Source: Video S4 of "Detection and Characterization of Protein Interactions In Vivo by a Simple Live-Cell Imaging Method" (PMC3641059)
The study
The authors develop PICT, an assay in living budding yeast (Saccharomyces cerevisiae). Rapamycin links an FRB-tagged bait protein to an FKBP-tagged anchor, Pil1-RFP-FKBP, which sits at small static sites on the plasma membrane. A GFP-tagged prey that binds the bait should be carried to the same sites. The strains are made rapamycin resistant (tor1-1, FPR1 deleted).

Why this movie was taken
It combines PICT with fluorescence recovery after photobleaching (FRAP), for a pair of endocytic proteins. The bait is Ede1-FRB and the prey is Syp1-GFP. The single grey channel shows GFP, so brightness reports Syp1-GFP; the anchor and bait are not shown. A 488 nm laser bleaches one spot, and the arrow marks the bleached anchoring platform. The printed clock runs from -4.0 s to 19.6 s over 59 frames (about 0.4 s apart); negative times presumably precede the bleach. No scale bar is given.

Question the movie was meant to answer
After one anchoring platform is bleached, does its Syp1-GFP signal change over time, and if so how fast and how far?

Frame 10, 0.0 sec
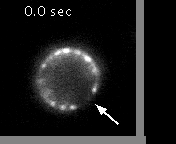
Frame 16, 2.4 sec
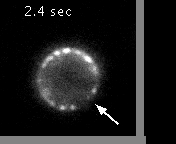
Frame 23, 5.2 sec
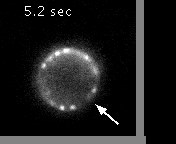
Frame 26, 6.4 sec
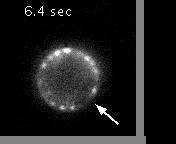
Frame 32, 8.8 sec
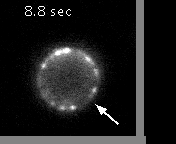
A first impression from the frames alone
Recovery is delayed and S-shaped: a flat stretch to about 10 s, then most of the signal within about 5 s. Frames: the arrowed site shows only haze and streaks through frame 35 (10.0 s). It forms a faint spot by frame 41 (12.4 s), a compact one by frames 45-47, and stays near its old level to the end. Established: independent release and rebinding at fixed sites should recover fastest at first. Inference: the delay could mean that Syp1 leaves as groups or re-forms cooperatively (F-BAR scaffolds can self-assemble), that Ede1-Syp1 clusters exchange as units, or that a new endocytic site assembled at the same place. Focal drift and noise at a single site are serious alternatives. The adjacent interior partly refilled within about a second, so lack of soluble fluorescent Syp1 does not easily explain the delay.

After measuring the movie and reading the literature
One bleached Syp1 spot refills late, then quickly
After a laser erased one spot of the yeast protein Syp1, that spot stayed dim for about ten seconds and then refilled within about seven, which steady one-by-one exchange does not predict, although a single spot cannot show whether the cause is reassembly or late supply of fresh protein.

The cause of this delay is untested: the movie shows one bleached platform, without the anchor, the bait or a later coat protein.

What is seen is clear, in 1 of 1 bleached sites. If Syp1 molecules leave and rebind independently from a steady supply, refilling should be fastest at first. Here the spot is flat at about 20% until about 10 s and reaches its old displayed level by 17-18 s. A single exponential fits much worse than a delayed or logistic curve, and simulated fluctuations around an exponential seldom imitate it (0-4%). Neighbouring spots stay in place and near level, so focus is not the cause. Every frame is rescaled to one mean brightness; removing the gain keeps the shape but lowers the end level.

The reading I lean towards, at about 40%, is that Syp1 content at platforms changes, so that the climb is net re-accumulation. Natural Syp1 patches come and go over 30-92 s. In this cell 1 of 8 unbleached platforms fades by 29-40% and returns, and three others drift by a quarter or more, whereas 0 of 10 peaks with the stable Ste50 prey fade and return by 25%. But 7 of 8 do not fade and return, the one fade is partial, and no unbleached platform empties. The Ste50 movie also has much coarser timing. So the support is modest.

Late supply is the strongest rival, about 27%. The bleach was much wider than the spot. Cortex at the two ends of the dark zone recovers by 6-8 s and its middle at 12-14 s, as inward supply would give, though the latest sectors hold the spot itself and deeper-bleached sectors recover sooner. Exchange driven by measured pools fits poorly, but blur weakens that test. An object sliding in is possible because the spot was broad and displaced just before the bleach. Cooperative refilling in all-or-none steps is disfavoured as a general rule by the SD in the paper's plot, but not at this site.

The paper reports fast exchange and plots the mean of 12 sites rising from time zero. This site lies below that mean early and 2.4 SD above it at 18 s, and the paper does not mention a delay. Ede1 at native sites has a half-time of 7.8 s. What is left as new is one unusual trace. The 12 single traces with Pil1-RFP, or a narrower bleach, would decide between re-accumulation and supply.

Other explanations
1. Late supply of fluorescent Syp1 after a wide bleach (about 27%). For: about 45 degrees of cortex was darkened; interior falls to about 55% and ends near 79%. Half-recovery is early at both ends (6.8 s at 30 degrees, 6.0-7.2 s at 66-70) and latest in between (12-13.6 s at 38-46), which an edge-in supply would also give. Against: the deepest-bleached sectors (50-58 degrees) recover at 8.0-11.6 s, before the spot's own sectors; the late maximum coincides with the spot, whose own signal enters it; first-order exchange driven by measured pools fits worse (AIC -173 to -192, logistic -234). These pools contain out-of-focus light, so this is not excluded.
2. Cooperative re-formation or group exchange at a stable platform (about 12%). For: convex climb. Against as a general all-or-none rule: expected SD about 0.47-0.50, plotted SD 0.14-0.27 by my hand reading. Not excluded at this site.
3. An object sliding in along the cortex or into the plane (about 12%). For: broad moving pre-bleach spot and haze beside n25. Against: grows in place, neighbours hold.
4. Plain exponential plus noise (about 6%): 0-4% of simulations, with my own assumed tau and noise.
5. Focus or display scaling (about 3%): neighbours level, shape survives gain removal.

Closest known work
Nearest: PMC9064294 (opened). Ede1-EGFP at native endocytic sites recovers with half-time 7.8 s and 91% mobile; in condensates 22 s and 63%. Same: fast turnover of an early endocytic protein by FRAP. Differs: Ede1, not Syp1; no Pil1 anchor; no lag in the passages read.
PMC11451990 (opened): Syp1 and Ede1 arrive together; Syp1 sites last 30 s (daughters) or 92 +/- 52 s (mothers). Same: whole-site assembly and loss. Differs: no bleaching or anchor.
PMC4299599 (opened): Ede1 oligomers localise Syp1; no Syp1 FRAP found by word search.
The paper's reference 18 was not found. Searches for delayed FRAP and Pil1-anchored Ede1 gave no match by title and opening.
Left as new: only a delayed single-site trace for Syp1 on an artificial platform, and partial fading of one unbleached platform.

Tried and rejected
Single exponential or line. Focus drift. Bleach-correction gain as cause of the shape. Exponential plus correlated noise, 0-4%. Competition with n83: trace correlation -0.05. All-or-none steps at every site, disfavoured by the plotted SD. Pool-driven exchange fits poorly, but the angular test leaves late supply open. My earlier statement that n83 nearly disappears is withdrawn: it fades by 29-40%.

